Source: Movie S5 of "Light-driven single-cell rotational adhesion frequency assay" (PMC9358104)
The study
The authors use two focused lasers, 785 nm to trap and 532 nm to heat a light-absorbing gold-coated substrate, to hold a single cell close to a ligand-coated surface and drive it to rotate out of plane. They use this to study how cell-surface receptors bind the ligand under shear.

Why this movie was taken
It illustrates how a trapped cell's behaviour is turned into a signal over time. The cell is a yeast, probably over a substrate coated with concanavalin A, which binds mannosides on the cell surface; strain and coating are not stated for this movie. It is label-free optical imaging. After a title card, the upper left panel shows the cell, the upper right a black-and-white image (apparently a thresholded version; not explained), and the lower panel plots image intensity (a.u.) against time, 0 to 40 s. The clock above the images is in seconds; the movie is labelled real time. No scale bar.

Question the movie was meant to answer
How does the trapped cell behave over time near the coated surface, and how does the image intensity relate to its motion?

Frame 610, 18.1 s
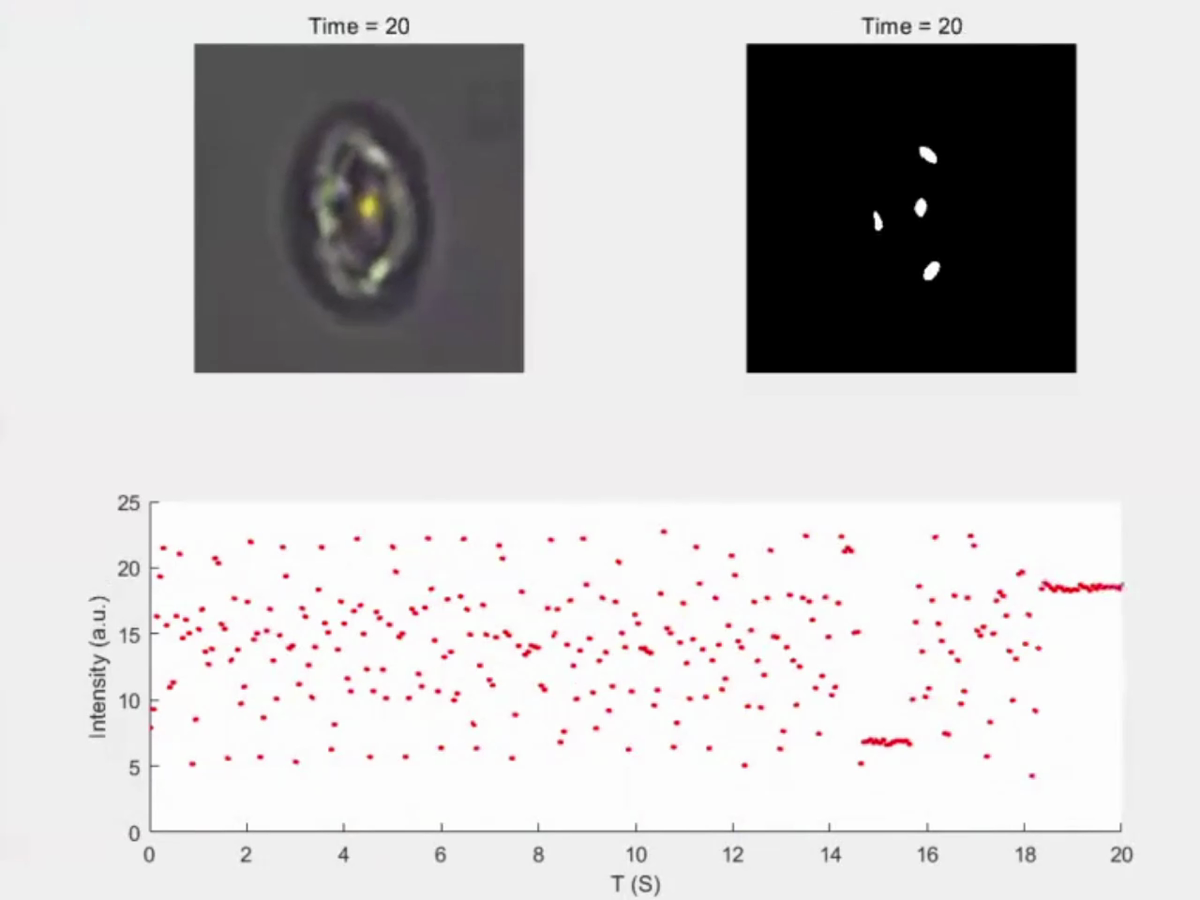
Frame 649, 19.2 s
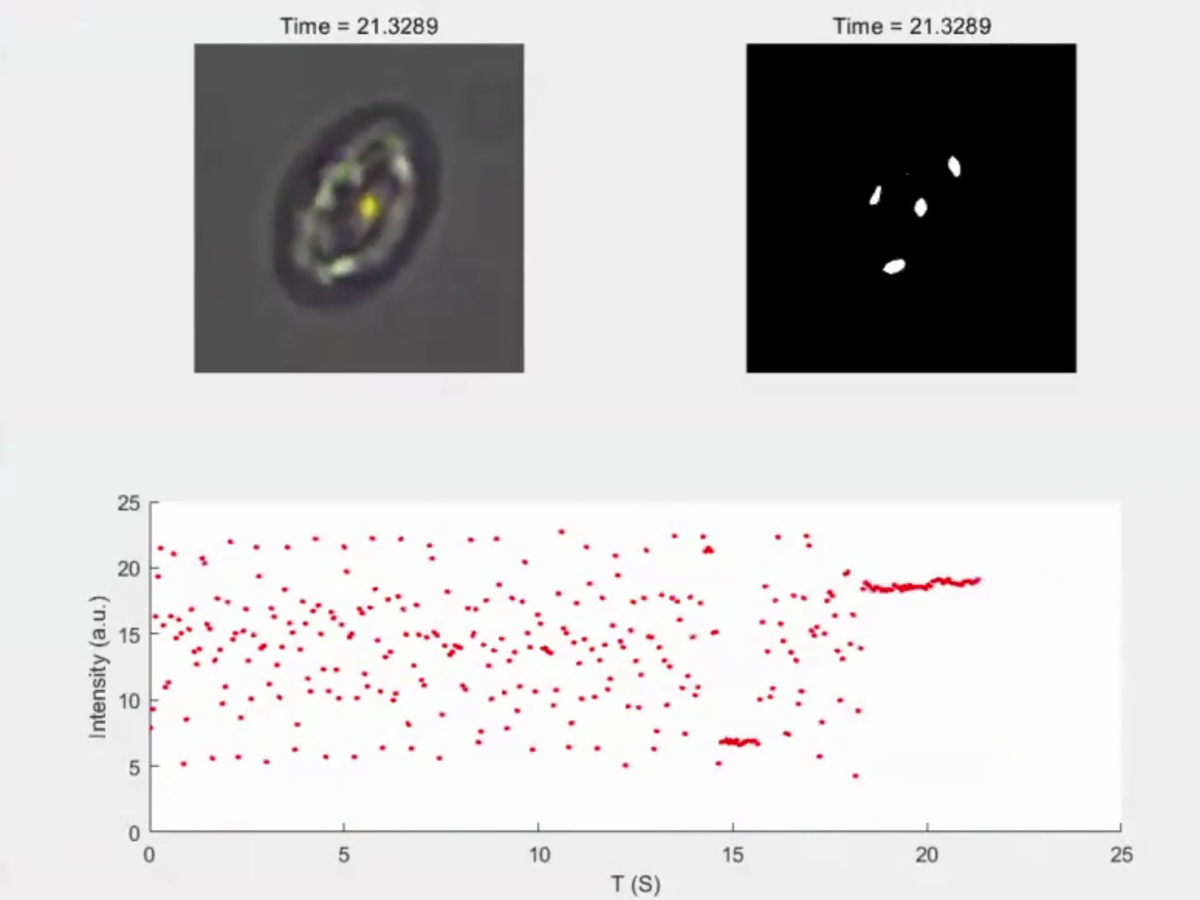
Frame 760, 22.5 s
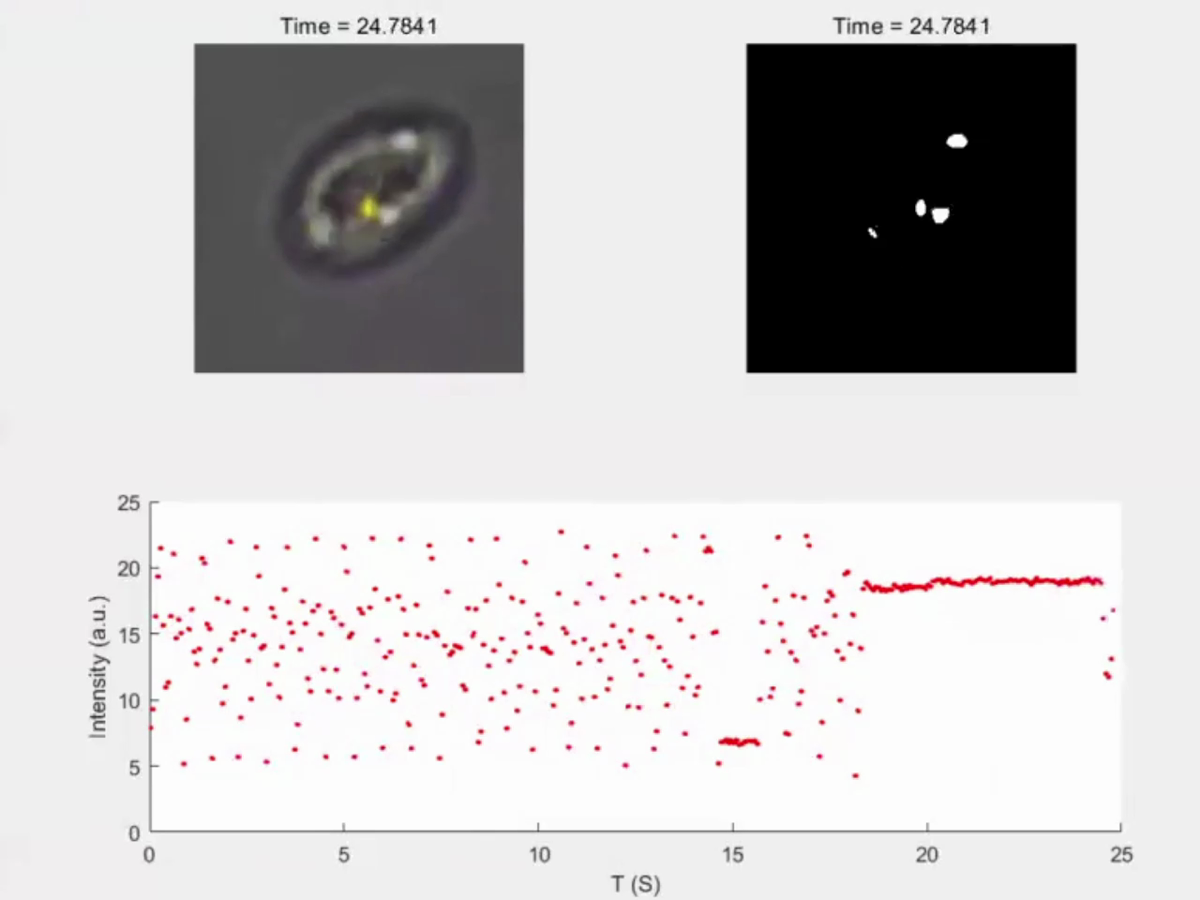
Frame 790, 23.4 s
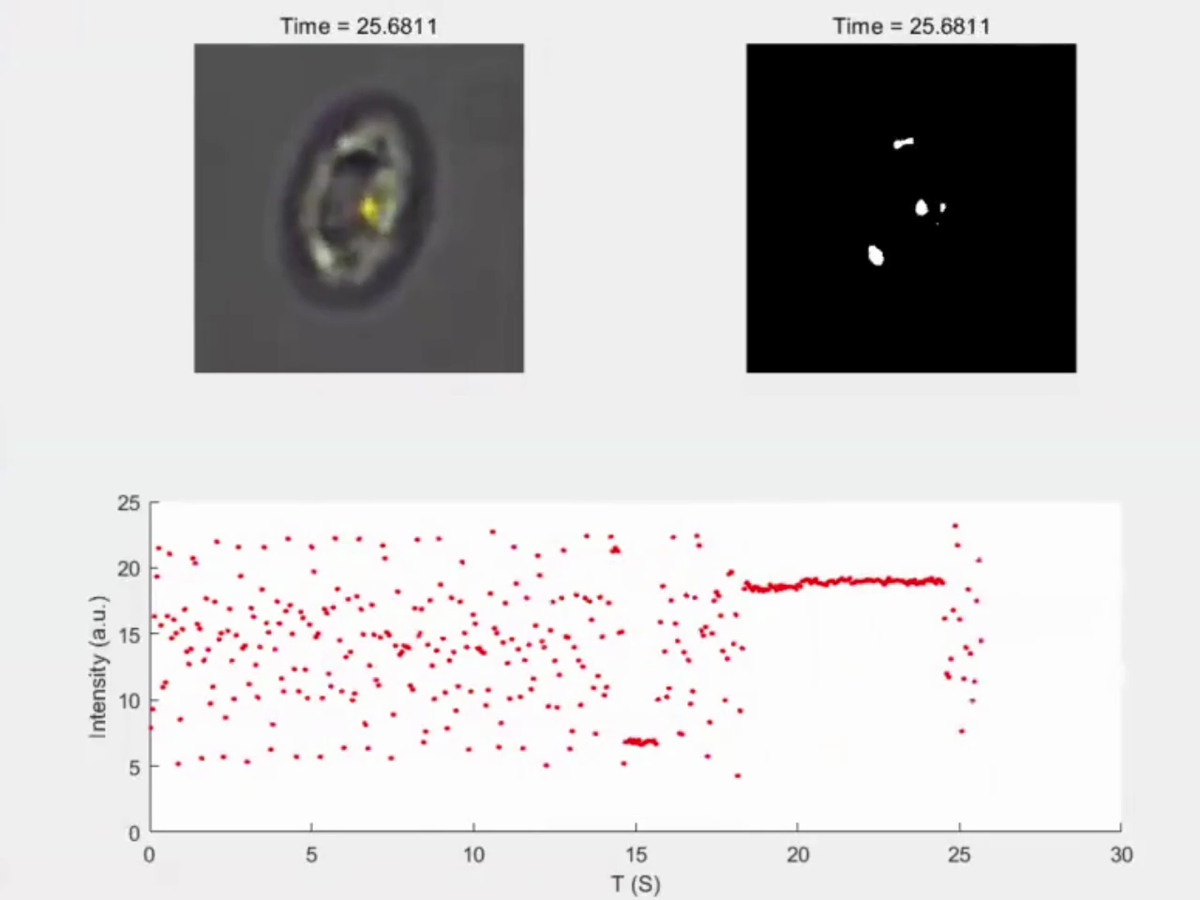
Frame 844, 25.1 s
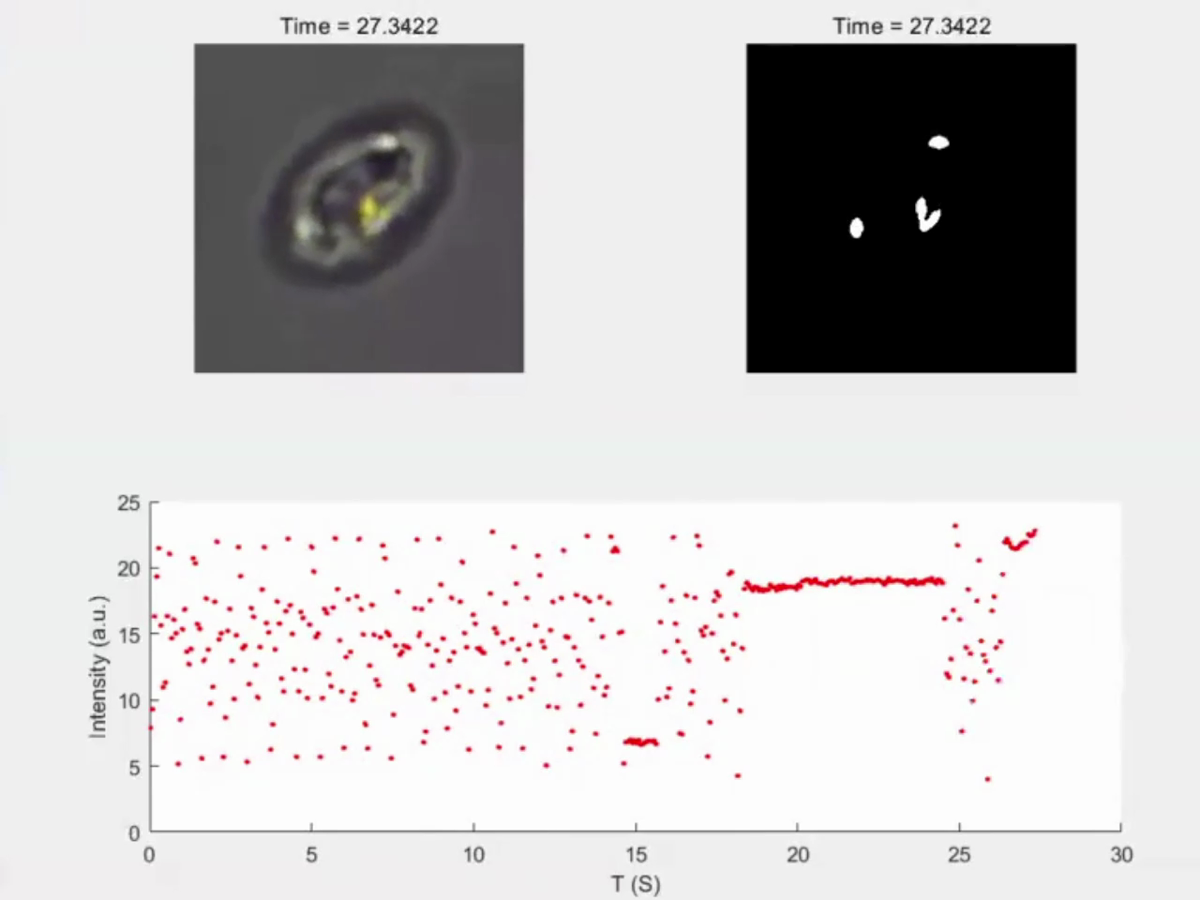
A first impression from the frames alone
Arrest and rolling turn the cell in opposite in-plane directions. In the holds beginning near 18.4 and 26.4 s on the clock, the long axis swivels clockwise by tens of degrees. After release and while rolling (about 24.8-26.2 s, and again around 31-32 s) it swings back counterclockwise toward its early tilt. The counterclockwise swing also occurs during the partial slip at 29.9-30.9 s. A possible explanation is that a caught wall patch lying off the roll axis converts the rolling drive into a yaw torque, while free rolling restores alignment with the flow. If so, swivel sign and speed would carry information about where the tether is, which the intensity trace largely misses. The final hold hardly swivels, so this is not a general rule.

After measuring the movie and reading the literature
Yeast scored as stuck can still pivot
In 3 of 8 moments when two trapped yeast cells were held and stopped rolling, the cell still turned flat on the surface by roughly 28 to 60 degrees, although the paper scores such moments simply as adhesion.

Three tests the proposed mechanism needs cannot be run here: imaging the contact, reversing the drive, and rotating the polarisation. Two that could be run went partly against it.

The assay scores a yeast as rolling or adhered. In this recording two of four adhered periods are not still. In the second hold the long axis turns clockwise from 23 to -37 degrees and further before release; in the third from -17 to -72 degrees. Internal texture stays locked during both (mean correlation 0.98-0.99, against 0.29-0.43 while rolling), so roll has stopped and only yaw proceeds. After each, rolling carries the axis counterclockwise. A second encoding, Movie S3, gives the same angles. A different cell, in Movie S6, swivels clockwise in one of four labelled holds, at -16.5 degrees per second, and counterclockwise before and after; the other three change by +2, +4 and 0 degrees per second. The total is three of eight holds in two cells.

The rule in the title does not hold. The cell first rolled clockwise by 35 degrees. The second counterclockwise turn began more than a second before rolling, after a small roll step, in a locked cell. Clockwise turning began 0.3-0.5 s before both arrests. I also withdraw a heading-restoring torque: steady rolling alone shows no relation between angle and yaw rate (r=-0.03, n=118), and the post-release segments point to different headings.

Nor does swivel sign locate the tether. The cell pivots about one point, 2-5 px from the visible laser spot. The cell sits a similar distance to the same side of the laser in all phases, and offsets match in clockwise, counterclockwise and still holds. The pivot may be the trap.

Large yaw does not need binding. The S4 cell, which never binds, turned about 150 degrees early. Once settled it never matched the net turns of holds 2-3 (0 of 132 and 0 of 143 overlapping windows), but 7-11% of windows spanned as much.

The paper neither describes nor plots this in the text and Figs 1-5 I saw; supplement images could not be displayed. The nearest opened paper rolls yeast by thermo-osmotic flow without adhesion. Others opened did not report driven pivoting during arrest in the passages or keywords checked.

What remains is modest: in these two cells a bond that stops roll need not stop pivoting. That yaw freedom reflects few or point-like bonds is inference, untested.

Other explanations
R1. The pivot is the trap centre, not a tether (about 50%; compatible with the best explanation, concerns location only). For: pivot within 2-5 px of the spot; same-side offset in all phases. Against: forcing it onto the visible spot fits worse (0.74 and 0.98 px against 0.23 and 0.26), though the spot may not mark the 785 nm focus.

R2. Off-axis patch turns roll drive into yaw and swivel sign reports tether place (first reader; about 12%). For: pivot is off the long axis. Against: perpendicular offset is -12.3, -14.8, -15.3 and -14.5 px in holds 2, 3, slip and 4, yet yaw is cw, cw, ccw and nearly nil.

R3. Ordinary yaw of a trapped cell, with or without binding (about 35%). For: never-binding S4 yawed about 150 deg early; even after 13 s, 7-11% of hold-length windows span as much as holds 2-3; turning precedes lock twice. Against: after 13 s none of 132 and 143 overlapping S4 windows has as large a net turn (early windows included: 11-12%), and this cell's own steady rolling never exceeded 15 deg net.

R4. Operator, stage, power or polarisation change (about 10%). Half-wave plates are in the path. Laser spot stays within 0.8 px SD; power and polarisation are not recorded.

R5. Segmentation or display artefact (under 2%): excluded by the S3 copy and by eye.

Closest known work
Nearest opened: PMC13381599 (passages). Same: thermo-osmotic flow rolls a lying ellipsoidal yeast about its major axis over gold, and flow asymmetry sets the axis. Differs: cells are kept off adhesion; no yaw during arrest in the passages read. Left as new: driven pivoting while roll is locked by a bond, in 3 of 8 holds of 2 cells.

PMC10189788 (passages): the group's review; in-plane rotation there is imposed by beam shape; no pivoting of adhered cells in passages read.
PMC5491521 (passages): bacteria on multiple reversible tethers; residual in-plane vibration falls as adhesion force rises. Same idea that residual motion reports tethering; nanometre vibration, not driven yaw.
PMC5349612 (keyword search, no match; abstract): rotation tracking of rolling cells to map adhesion.
PMC5974025 and PMC10117878 (keyword searches for rotation, pivot and anchoring, no match): bacteria adhering in flow.
PMC9882580 (not opened): preprint of the review.

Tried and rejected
- "Held = cw, rolling = ccw" as a rule: fails at 0.6-1.6 s and 29.8-30.9 s.
- Restoring heading at +27 deg: withdrawn, not present within steady rolling or at consistent zeros.
- "Both releases coincide with roll onset": withdrawn; 1 of 2.
- Swivel sign as readout of tether position: offset alike in cw, ccw and still holds.
- Slow hidden roll in holds 2-3: texture is locked.
- S3 as a repeat: same recording.
- Pivot fits in rolling phases are poor (1.2-5.9 px rms); the slip pivot spans 20 deg and is weak.
- Angles before trapping in S1 and S2 are segmentation failures, unused.
- S4 windows overlap, so fractions are a guide, not a p value.
- One mistyped paper id was read and ignored.

